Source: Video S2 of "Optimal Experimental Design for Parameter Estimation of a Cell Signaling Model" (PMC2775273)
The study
The authors use a numerical method to choose drug doses and timings for live-cell imaging, so that the data help to estimate the parameters of a model of PI3K signalling and its lipid product PIP3.

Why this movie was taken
It is the first computer-designed experiment. One serum-starved NIH 3T3 fibroblast is filmed by spinning disk confocal microscopy. It carries CF-p85 (CFP, FKBP and a PI3K-activating p85 peptide; cyan, looks blue in the frames), Y-PH (YFP on the Akt PH domain, a PIP3 sensor; yellow, looks orange) and untagged, plasma membrane-targeted Lyn-FRB. The drug iRap links FKBP to FRB; LY29 (LY294002) inhibits PI3K. 30 nM iRap is added just before the start; at 5 min iRap is raised to 1 µM and LY29 added; at 15 min LY29 is washed out with iRap kept. Labels give the current drugs. Green square: region where fluorescence is measured. One frame per minute, clock 00:00 to 24:00 (min:s). The 15 min frame was lost to brightfield light. No scale bar.

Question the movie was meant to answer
Where in the cell is each of the two fluorescent proteins, and does this change under each drug condition?

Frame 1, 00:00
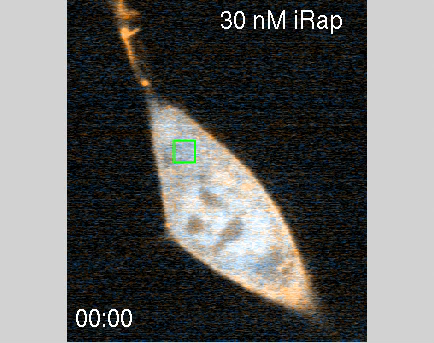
The membrane of this fibroblast already seems to hold some PIP3, while most of both reporters is still inside the cell. Y-PH outweighs CF-p85 along the cell edge, at the lower tip and in the thin process, whereas the two overlap through the cell body. They are brightest in a central area with darker patches, probably the nucleus with its nucleoli. CF-p85 shows no clear rim.

iRap should tether CF-p85 to Lyn-FRB at the plasma membrane. The p85 peptide is known to bring along the cell's own p110 catalytic subunit, which phosphorylates PIP2 to PIP3 (PMC2518103), while phosphatases such as PTEN remove PIP3. Y-PH binds PIP3, so it follows the balance between the two. The square lies in cytoplasm, where recruitment of either protein should appear as dimming. LY29 blocks PI3K catalysis but not tethering, so it can separate where the enzyme is from what it makes.

A Y-PH rim without a CF-p85 rim most likely means PIP3 left despite starvation, or some PIP3-independent binding of the PH domain. Another cell of this study, apparently filmed before any iRap, already has a Y-PH edge without a CF-p85 rim, so recruited enzyme is not needed to explain it. In this cell a small early effect of the low dose cannot be excluded.

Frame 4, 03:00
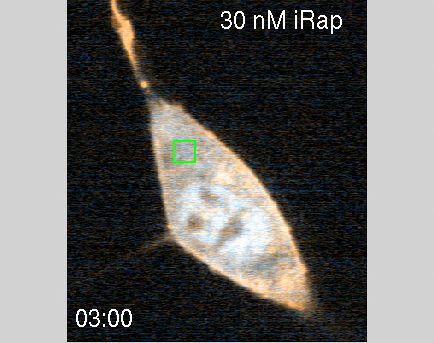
CF-p85 is beginning to leave the cytoplasm, as expected if 30 nM iRap tethers only part of it to Lyn-FRB. Over three minutes the cytoplasm, including the measured square, loses about a tenth of its CF-p85 but no Y-PH. The presumed nucleus keeps both reporters and now stands out more sharply. CFP bleaching should have affected the nucleus too; a nuclear pool that must first exit through the pores would lag in this way.

Part of this CF-p85 probably goes to the membrane of the long process, where its signal nearly doubles while Y-PH stays about level, although the process also widens into focus. Along the cell body CF-p85 still forms no distinct rim; a modest amount spread over that whole membrane could be hidden in the cytoplasmic signal. Y-PH still dominates the edge, lower tip and process, so PIP3 persists there, and the edge gains perhaps a tenth in Y-PH.

The long process loses its small side branches and becomes smoother, while a thin fibre at the cell's side corner becomes clear by 1 min and longer by 2 min. PIP3 can drive protrusion through Rac, but this fibre may simply have come into focus.

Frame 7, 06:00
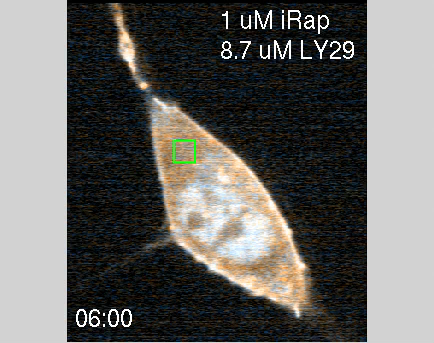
CF-p85 now moves strongly to the plasma membrane, in the first minute after iRap is raised to 1 µM. At 5 min the edge was still mainly Y-PH, but at 6 min CF-p85 joins it along most of the edge, at both cell ends and in the long process. The cytoplasm, including the square, loses nearly a third of its remaining CF-p85 in this minute and is left with mostly Y-PH. The higher dose probably links far more FKBP to Lyn-FRB, and diffusion across a cell this size takes only seconds.

The low dose had already worked slowly: between 0 and 5 min the cytoplasm lost nearly a fifth of its CF-p85, while the long process steadily gained it. The nucleus keeps almost all its CF-p85 throughout, which argues against bleaching and supports slow exit through the pores.

Y-PH stays in the rim at about its 5 min level, so PIP3 has probably not yet been cleared, although LY29 should be stopping its synthesis. Y-PH in the cytoplasm is also unchanged within noise; the shift there comes from loss of CF-p85.

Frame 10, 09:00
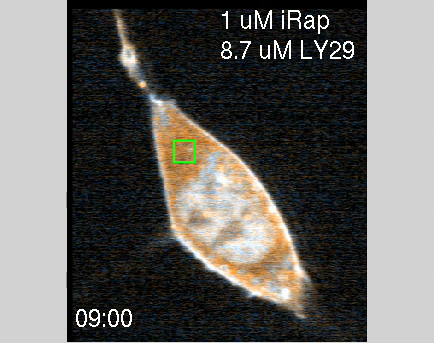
CF-p85 is now largely cleared from the cytoplasm and held at the plasma membrane, most of it by 7 min, with little further change to 9 min. The cytoplasm, including the square, is left with mainly Y-PH, while the edge becomes a thin rim rich in both proteins. Tethering therefore proceeds with LY29 present, as expected for a drug that blocks catalysis, not the FKBP-FRB link.

The presumed nucleus slowly loses its bluish-white CF-p85 excess and turns greyer, consistent with gradual export and capture; bleaching is a weaker explanation, since this pool did not fade during the first five minutes of equal imaging.

Y-PH rises slightly in the cytoplasm and does not clearly leave the rim. In another cell of this study, 1 µM iRap without LY29 made Y-PH drain from the cytoplasm within two to four minutes. Its absence here, with the enzyme in place, suggests that 8.7 µM LY29 blocks most of the expected PIP3 synthesis, while the earlier PIP3 persists or falls only a little.

CF-p85-rich patches appear beside the nucleus and near the lower tip from 7 min. The most compact one, near the tip, also carries Y-PH and could be a membrane fold or an internalised vesicle. The side fibre fades, perhaps by retracting or leaving focus.

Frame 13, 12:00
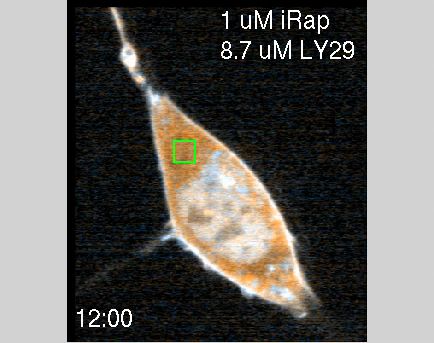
The cell is now near a steady state under LY29: CF-p85 stays tethered at the plasma membrane, and the cytoplasm, including the square, keeps mainly Y-PH with no clear further shift. The rim still carries both proteins, so inhibition has not visibly emptied it of Y-PH. That would fit low residual synthesis balancing PIP3 breakdown, though cytoplasmic Y-PH next to a thin edge can mimic some rim signal.

The nucleus continues its slow change from bluish-white to a warmer grey, consistent with CF-p85 still leaking out to be captured.

CF-p85-rich patches beside the nucleus and near the lower tip grow brighter and sharper by 12 min, with little matching Y-PH. They became visible only after iRap was raised and now exceed the CF-p85 signal seen there earlier, so recruitment explains them better than autofluorescence. They may be Golgi or endosomal membranes where Lyn-FRB captures CF-p85; Src-family kinases, which share Lyn's lipid anchoring, are known to pass through perinuclear recycling endosomes and Golgi (PMC5524651).

The side fibre reappears, its base brightening by 12 min, so its earlier fading was more likely a focus change than lasting retraction.

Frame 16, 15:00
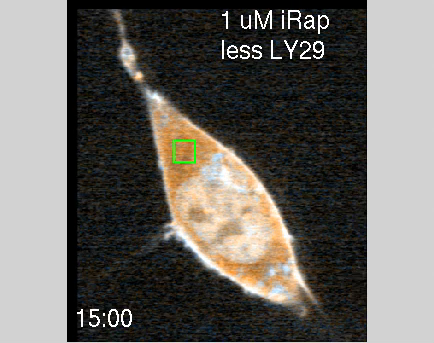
The cell holds its LY29 steady state through 14 min, and the first frame after washout at 15 min shows no clear response yet. CF-p85 stays tethered at the rim, and the cytoplasm, including the square, is still rich in Y-PH, with slightly more than at 6 min. LY294002 binds PI3K reversibly, so the recruited enzyme should regain activity as the drug leaves; Y-PH would then drain from the cytoplasm to the membrane. Drug exit and PIP3 build-up probably need longer than this. Stray light raises the background at 15 min, so small brightness changes there are unreliable.

The nucleus keeps shifting toward Y-PH, most clearly by 14 min, before washout, which fits continued CF-p85 export and capture. Bleaching should contribute little, because nuclear CF-p85 held steady while most of it was still untethered.

The CF-p85-rich patches beside the nucleus and near the lower tip persist, as expected if they are internal membranes carrying Lyn-FRB.

A thin fibre beside the lower tip becomes clear by 13 to 14 min. As it precedes washout, renewed PIP3 synthesis cannot explain it; it may be a retraction fibre or a focus change.

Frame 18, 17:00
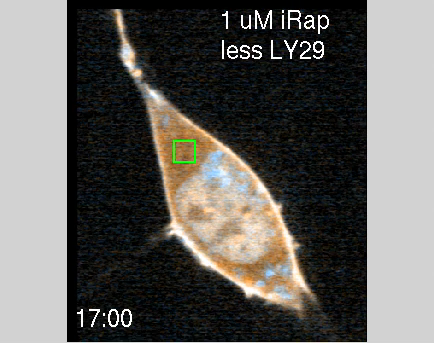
Y-PH now moves from the cytoplasm to the plasma membrane, so the tethered PI3K is probably making PIP3 again as LY29 washes out. The shift is slight at 16 min and clear at 17 min: the cytoplasm, including the square, has lost about a seventh of its Y-PH while the rim stands out more strongly above it. The long process dims in both reporters at 16 min and recovers at 17 min, probably a focus change, but becomes slightly richer in Y-PH relative to CF-p85. Fading stray light may add to the dimming but cannot enrich the rim. CF-p85 was already in place, so the one to two minute delay probably reflects drug exit and lipid build-up. In another cell given iRap without LY29, Y-PH also trailed CF-p85 by one to two minutes, so lipid build-up alone could explain much of it.

The CF-p85-rich patches beside the nucleus and near the lower tip stand out more because Y-PH drains around them without collecting there. If they are internal membranes holding CF-p85, they build little PIP3, perhaps for lack of PIP2.

Small projections appear along the cell edge by 17 min. They could be early PIP3-driven, Rac-dependent ruffles, though similar bumps existed before washout.

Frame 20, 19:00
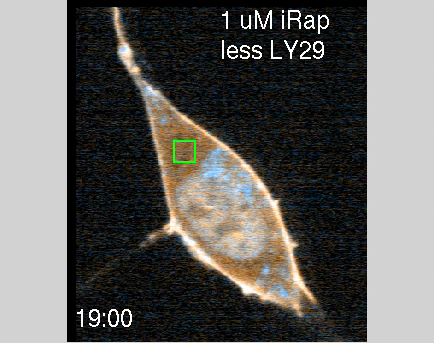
Y-PH keeps draining from the cytoplasm to the plasma membrane, so PIP3 is probably still rising as LY29's block lifts. The cytoplasm, including the square, has lost about 30% of its Y-PH by 19 min while the rim stays bright with it. CF-p85 at the rim weakens somewhat, but none returns to the cytoplasm, so it remains tethered; bleaching, focus or internalisation could cause the dimming. The Y-PH change therefore fits restored catalysis rather than new enzyme recruitment.

The nucleus now dims and turns from warm to bluish grey, clearly by 19 min, reversing its earlier drift. Nuclear Y-PH is probably following the depleted cytoplasm out through the pores, lagging as CF-p85 did. Grainier images and blurred nuclear detail mean a focus or signal change could contribute.

The side-corner fibre becomes longer, thicker and rich in Y-PH by 19 min, and a thin spike sharpens at the lower tip. PIP3-driven protrusion could explain both, but a faint strand already ran outward from the corner, so filling or refocusing is possible. The edge projections have not grown, which weakens my ruffle suggestion.

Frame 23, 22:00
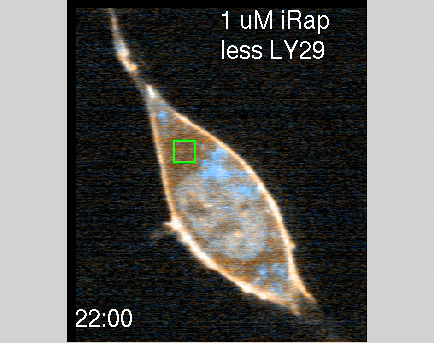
The cell is settling into a new steady state without LY29: both proteins stay on the plasma membrane, and Y-PH in the cytoplasm, including the square, falls a little more to 20 min and then levels off. PIP3 synthesis by the tethered PI3K has probably come back into balance with breakdown by phosphatases. Running out of free sensor is a less likely reason, since about two thirds of the cytoplasmic Y-PH signal seen at 14 min remains.

The nucleus loses further Y-PH to about 21 min and then holds its bluish grey, now with its darker patches resolved again. This strengthens the view that nuclear Y-PH is slowly leaving to follow the depleted cytoplasm, rather than a loss of focus. A few small Y-PH foci beside the presumed nucleoli stay bright as the rest of the nucleus dims, so some Y-PH seems to be held there by something other than plasma membrane PIP3.

The CF-p85-rich patches beside the nucleus become broader by 21 to 22 min, even relative to the nucleus. CF-p85 may still be accumulating on internal membranes, but part of their brightening at 22 min is shared by the nucleus, so signal or focus changes contribute.

The side-corner fibre fades at 20 min to a short stub, and several edge projections flatten. Restored PIP3 therefore drives no sustained protrusion here, which weakens my suggestion at 19 min.

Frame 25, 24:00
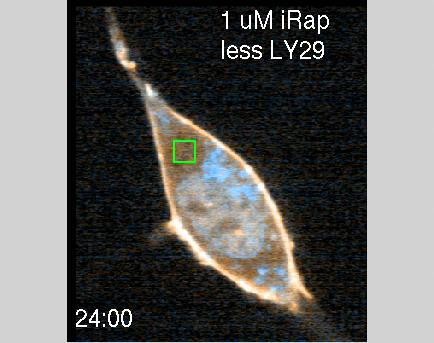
The cell holds its new steady state to the end. CF-p85 stays tethered at the plasma membrane, and Y-PH stays concentrated there too, so the active PI3K is probably sustaining PIP3 against phosphatases. Cytoplasmic Y-PH, including in the square, falls at most slightly by 24 min, a change small enough for bleaching to explain. The nucleus barely changes, so its exchange with the depleted cytoplasm may also be near its end.

The CF-p85-rich patches stay beside the nucleus, while those near the lower tip resolve into compact spots by 24 min. This favours vesicles or other discrete organelles over diffuse protein, although a focus shift could sharpen them. Having appeared only after 1 µM iRap, they are more likely captured CF-p85 than autofluorescence. The edge sends out no new protrusions.

Over the whole movie, CF-p85 left the cytoplasm in two steps, slowly and partly under 30 nM iRap and then almost fully within two minutes of 1 µM, and did not return on LY29 addition or washout. Y-PH moved clearly to the membrane only after washout, so enzyme location alone did not set PIP3; catalytic activity did too.

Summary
Drug-induced tethering of CF-p85 to Lyn-FRB brings PI3K activity to the plasma membrane; Y-PH reports the PIP3 it makes, set against phosphatase removal. At 0 min, under 30 nM iRap, both proteins fill the cytoplasm and nucleus, and Y-PH also marks the edge. By 5 min the cytoplasm has lost nearly a fifth of its CF-p85, with no clear rim along the cell body, while Y-PH at the edge rises slightly at most. Within a minute of 1 µM iRap, CF-p85 joins the rim, and it is largely gone from the cytoplasm by 7 min. LY29 does not prevent this, as expected for a drug that blocks catalysis rather than tethering. Up to 14 min the cytoplasm keeps its Y-PH and even gains about a tenth, although the enzyme is in place. In another cell of the study, 1 µM iRap without LY29 drained Y-PH from the cytoplasm within minutes, so LY29 is probably blocking most of the new PIP3. After washout, Y-PH drains from the cytoplasm and enriches the rim, slightly at 16 min and clearly from 17 to 19 min, then levels off from 20 min with about two thirds of the cytoplasmic signal left. Renewed synthesis by PI3K already in place explains this best.

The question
The movie answers it largely. Under 30 nM iRap, CF-p85 is mainly cytoplasmic and nuclear but slowly leaves the cytoplasm; Y-PH is there too, plus the rim (0 to 5 min). Under 1 µM iRap with LY29, CF-p85 moves clearly to the membrane (6 to 7 min) and stays, while Y-PH remains largely cytoplasmic with some at the rim (6 to 14 min). After washout, CF-p85 stays and Y-PH moves clearly to the membrane (17 to 20 min), remaining there to 24 min. The CF-p85 step at 1 µM and the Y-PH step after washout are clear. Y-PH loss from the rim under LY29 is small and uncertain: the rim hardly falls relative to the cytoplasm, and part of it is too bright for the display range. No pre-drug frame of this cell exists.

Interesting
First, the nucleus lags the cytoplasm: it keeps CF-p85 at 6 min, loses its excess by 15 min, then loses Y-PH through 21 min. Slow exit through nuclear pores is likely; bleaching is a weak alternative, because nuclear CF-p85 did not fade during the first five minutes. Photobleaching the nucleus and timing its refilling, or adding a nuclear export signal, would test this.

Second, CF-p85-rich patches beside the nucleus and near the lower tip appear from 7 min and persist to 24 min, mostly without matching Y-PH. Internal membranes carrying Lyn-FRB but making little PIP3 are likely: the patches follow the rise in iRap, appear in another cell before LY29, and Src-family kinases are known to pass through perinuclear endosomes and Golgi (PMC5524651). Autofluorescence fits poorly. Golgi and endosome markers, tagged Lyn-FRB and CFP-free control cells would settle this.

Third, Y-PH marks the edge at 0 min without a CF-p85 rim. Another cell, apparently filmed before iRap, shows the same, so PIP3 surviving starvation or nonspecific PH binding is more likely than early recruited enzyme; confidence is moderate. A PH mutant that cannot bind PIP3 would separate these.

